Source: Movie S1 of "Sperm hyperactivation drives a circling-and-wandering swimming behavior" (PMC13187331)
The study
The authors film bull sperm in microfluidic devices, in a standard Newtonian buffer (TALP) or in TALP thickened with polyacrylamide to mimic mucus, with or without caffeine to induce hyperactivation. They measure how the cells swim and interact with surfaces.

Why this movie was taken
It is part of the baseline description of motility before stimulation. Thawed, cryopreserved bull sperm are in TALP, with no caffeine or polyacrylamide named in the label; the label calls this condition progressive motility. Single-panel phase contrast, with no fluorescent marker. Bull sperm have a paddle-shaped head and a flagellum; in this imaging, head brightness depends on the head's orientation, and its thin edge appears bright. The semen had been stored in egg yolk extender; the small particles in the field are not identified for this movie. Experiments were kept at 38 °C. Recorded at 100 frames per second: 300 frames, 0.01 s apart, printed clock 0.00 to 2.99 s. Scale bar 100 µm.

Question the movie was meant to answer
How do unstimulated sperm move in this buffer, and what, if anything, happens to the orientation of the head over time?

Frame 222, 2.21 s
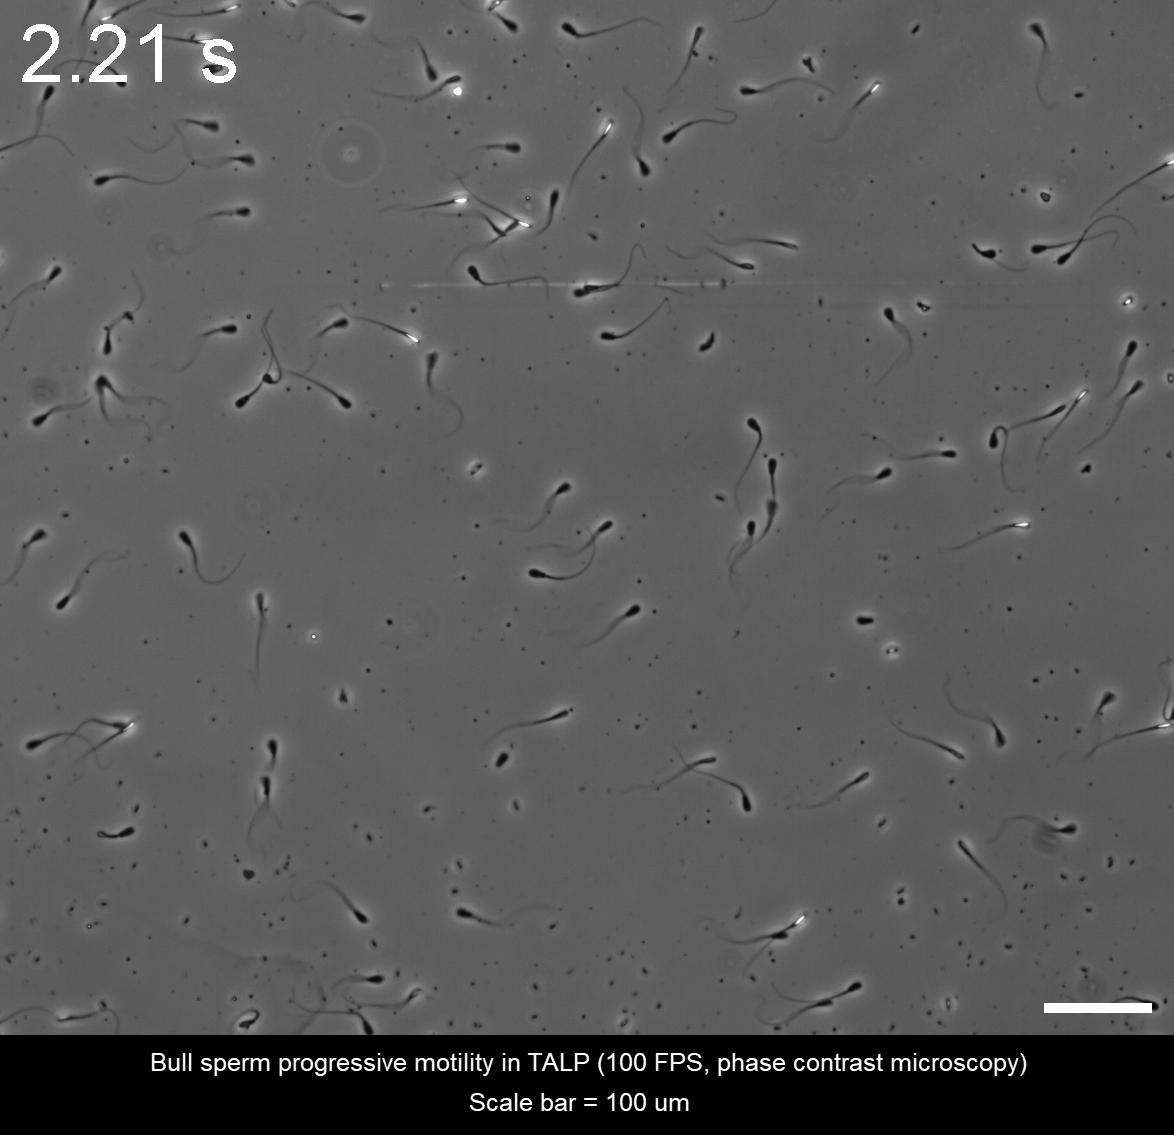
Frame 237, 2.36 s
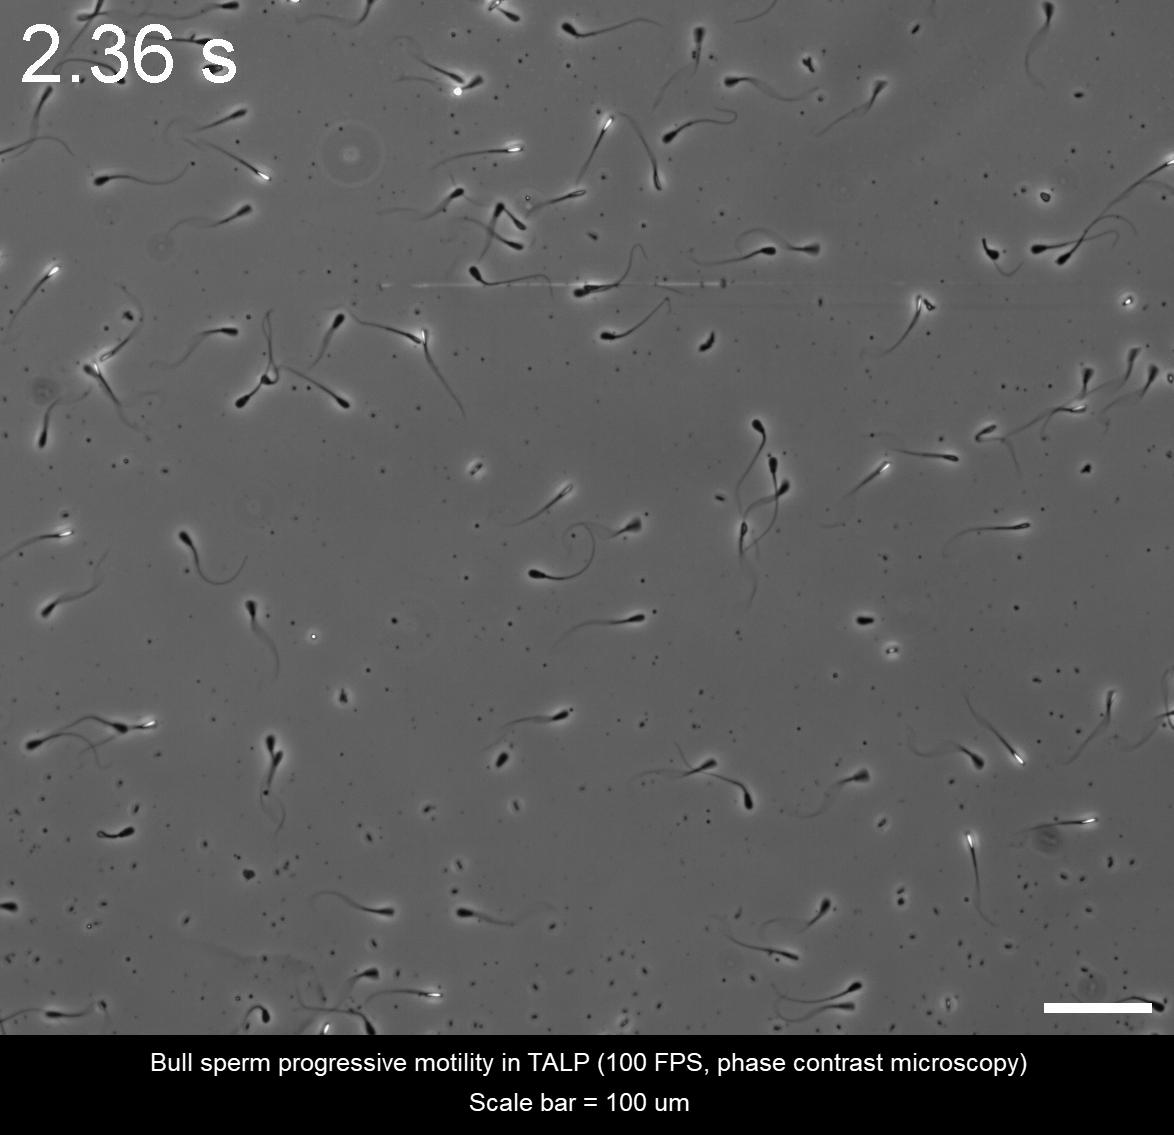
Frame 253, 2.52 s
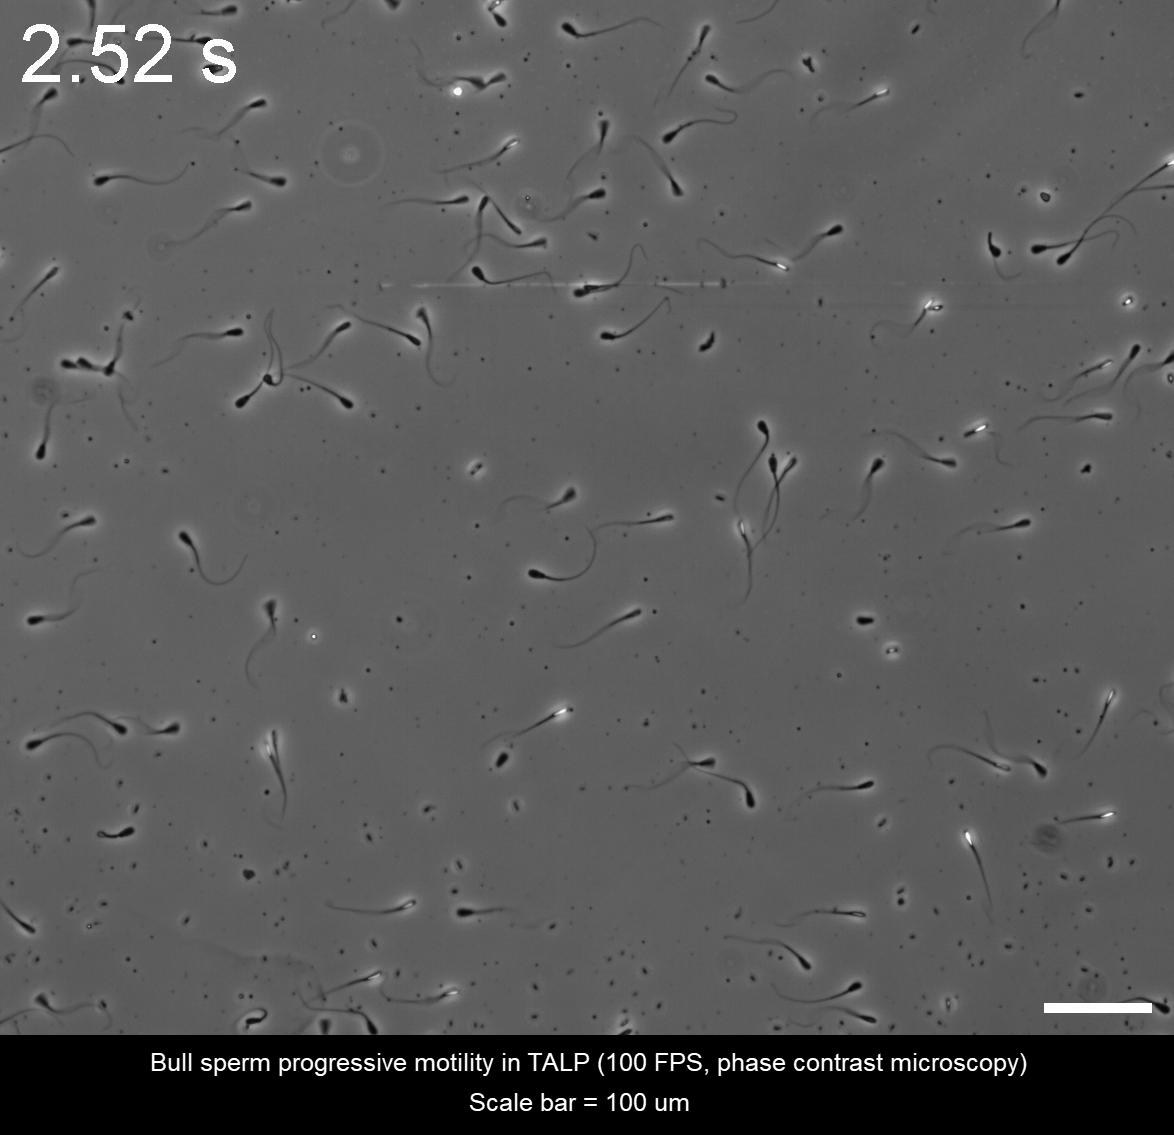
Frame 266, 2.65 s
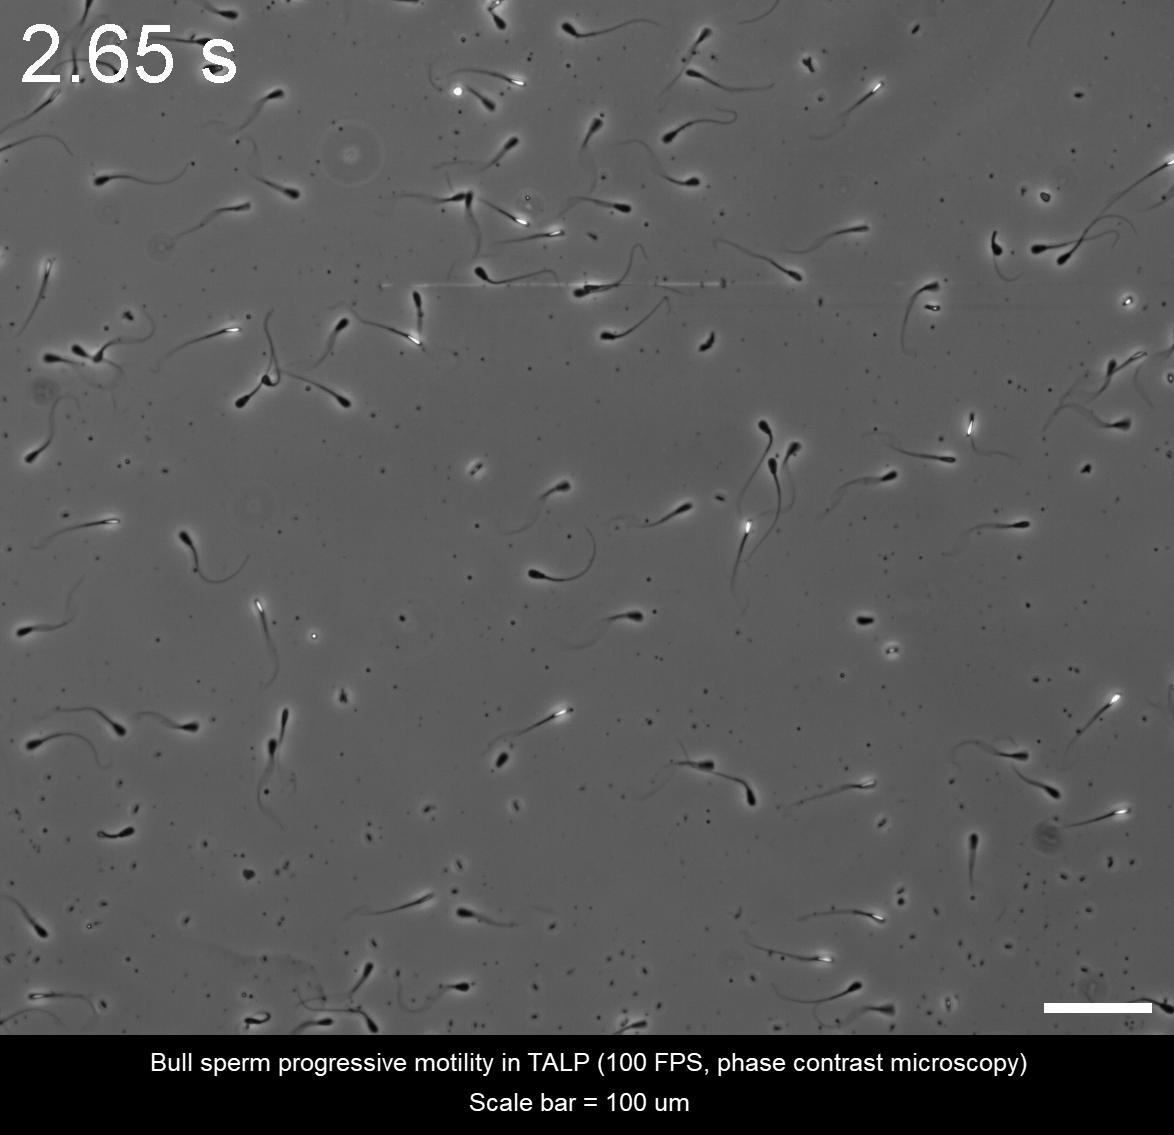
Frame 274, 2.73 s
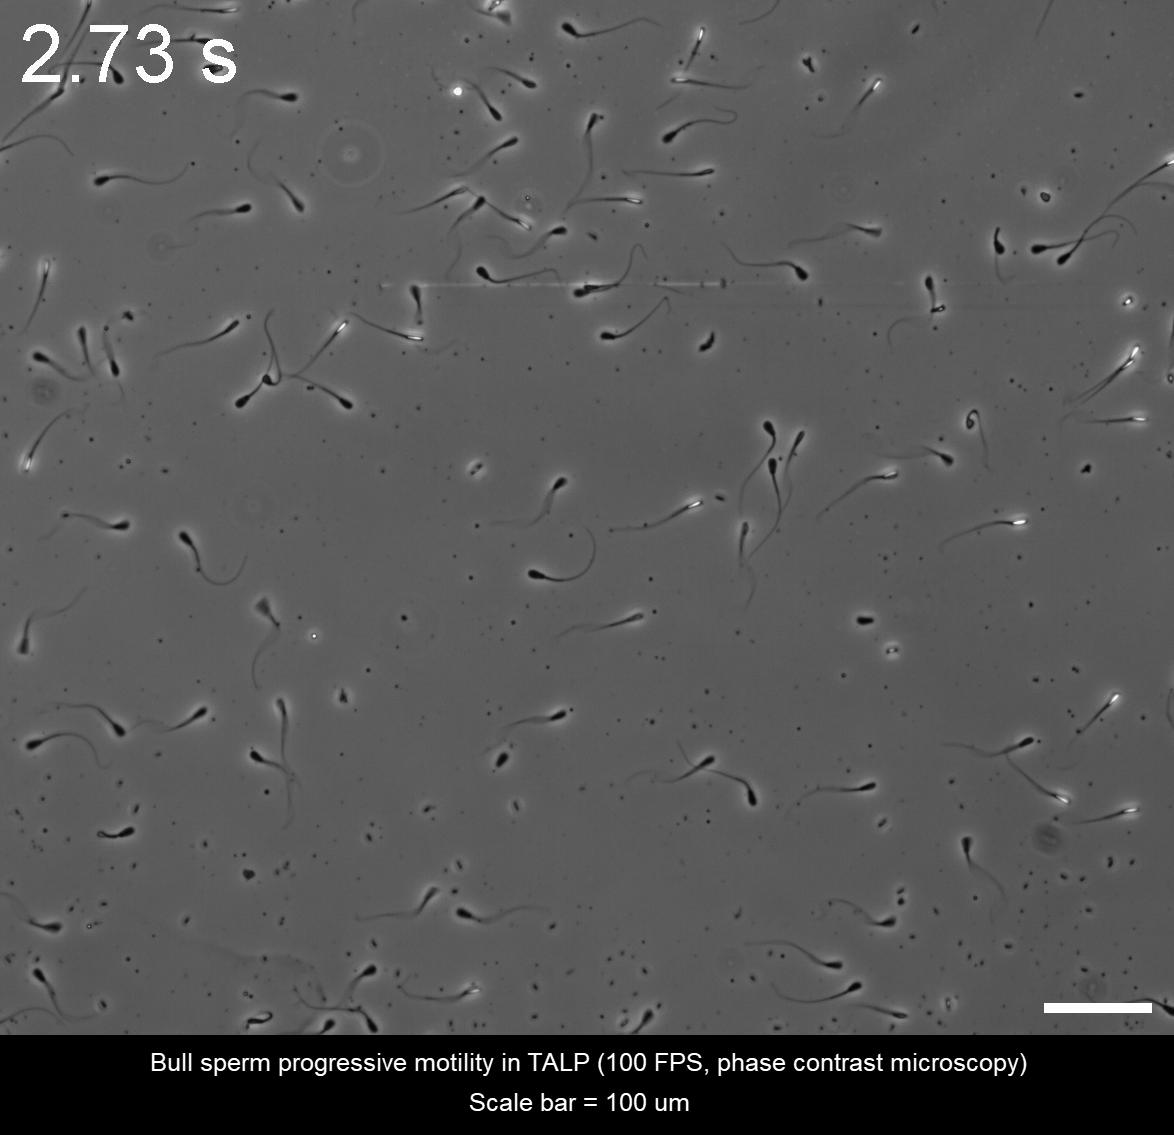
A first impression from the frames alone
A flashing sperm turns sharply to its right, so head turning does not guarantee a straight path. This swimmer travels roughly parallel to a neighbour until about 2.2 s. Its heading then swings from sideways to nearly straight down the field by 2.99 s, a turn of very roughly 70 degrees. It still shows edge-on heads during the turn, for example at 2.30, 2.36, 2.56 and 2.81 s. My rough tracking suggests a bend at least as tight as the arc of the non-flashing swimmer, and in the opposite sense. The summary explains that arc by lack of rolling. If rolling averages out beat asymmetry (known from other work), this cell should not turn so tightly. Inference: its rocking may be incomplete, its roll rate may vary over each turn, or contact with the surface or another cell may have deflected it.

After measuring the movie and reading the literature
A flashing bull sperm still curves right
One bull sperm whose head keeps flashing as it swims curves about 60 degrees to the right in one second, starting as it leaves another cell's tail and a fleck of debris, and bends of this size are common among the sperm tracked in this film.

Bull sperm have an uneven tail beat that would send them in circles; rolling about the long axis is thought to average this out. The first reader picked a sperm whose head keeps flashing edge-on, a sign of rolling, yet whose path turns right. Why it turns cannot be settled here: full rolling cannot be told from rocking without three-dimensional orientation, and the paper's other movies cannot test it.

What is seen: one continuous cell turns 38 degrees after 2.21 s and 60 degrees from 1.94 s. The claimed 70 degrees compares opposite phases of the head's side-to-side swing, which alone gives 71. Flashes arrive every 6-7 frames before and throughout the turn. This is 1 of 1 cell examined closely.

The turn starts earlier than stated, at 1.75-2.0 s, as the cell clears the tip of an inert sperm's tail beside a particle, 8 px away at closest. Its tail then overlaps a neighbour's, and the neighbour bends 25 degrees the other way. Contact probably helped start it, but turning at 33-60 degrees per second continues after the tails part.

Such bends are common here: 33 of 48 tracks turn 38 degrees or more in some 0.78 s, and 12 of 48 turn 70 or more. That set includes contacts and at least one cell that hardly flashes, and counts each track's largest turn. Typical turning is lower, median 16 degrees, against 32 for this cell.

Whether each flash is a half roll is unclear. Successive head kinks are negatively correlated, -0.52 here and -0.22 over 64 tracks, as full rolling predicts; but they change side in only 9 of 21 pairs here. Rocking remains open.

The general point is known. Irregular rolling spreads the direction of bovine sperm, and mouse heads brighten in abortive rolls while circling. The source paper calls these paths straight with small noise, and its Fig. 3a shows bowed tracks.

One weak lead remains: cells tend to curve toward the side where the flash falls, in 79 of 115 strong-turn windows, rho 0.27. A second measure gave no effect or the opposite sign, and in this very cell the sharpest right turn came while flashes were still on the left. It was found after looking and needs a preset test in new film.

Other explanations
1. Incomplete rocking, or abortive rolls that flash without turning over (known in mouse): about 25%. For: one edge-on view per beat; kinks lean to one side, only 9 of 21 sign changes. Against: lag-1 -0.52, about 2 s.d. by my estimate.
2. Uneven roll rate, longer on one face: about 15%, overlapping with the best explanation. Flash intervals stay at 6-7 frames; 10 ms sampling cannot resolve a small difference.
3. Passive deflection by tail, debris or neighbour alone: about 25%. Timing fits and the neighbour splays the other way; the turn persists after separation.
4. Identity swap: under 3%; the dense sheets show one continuous cell.
5. Heading illusion from head wobble: explains the excess (71 against 38 deg) but not the turn.
6. A fixed turning side for flashing cells: not supported; 47% of windows turn right.
Rivals overlap, so these do not sum to one.

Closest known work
Nearest, same species: PMC8387022 (opened, passages): bovine sperm; rolling is rapid, discontinuous and irregularly timed and lets asymmetric beaters go straight; the spread of roll intervals sets the spread of progressive direction. What is left as new: one more curved, flashing cell, and the unproven link between flash side and turn side.
PMC4354980 (opened, passages): mouse; bright heads at each roll, abortive rolls that brighten the head during circular swimming, abrupt path changes with sparse rolling. Already shows that a flash does not guarantee a straight path. Differs: mouse, mostly circular.
PMC6023239 (opened, passages): bull sperm by holography; flashes mark rolls, path curves between rolls, alternating roll and counter-roll proposed; a bull sperm without oscillating brightness circles.
PMC11809349 (opened, passages): simulation; spinning makes asymmetric beaters progressive in 3D.
PMC5680276 (search result only): tethered human sperm rotate through a second harmonic of the beat.

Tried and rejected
First movie load ran out of memory. First linking fragmented tracks; replaced. Moment-based head axis was noisy; replaced by midpiece direction. First kink script returned nothing; rewritten. Head offset at the flash as a predictor of turn: null or opposite in sign. Flash rate as predictor of curvature: too few non-flashing tracks. Side at one window predicting the next window's turn: no. Fixed turning handedness of flashing cells: none. Correction to my first version: the 48-track count is not restricted to flashing cells.

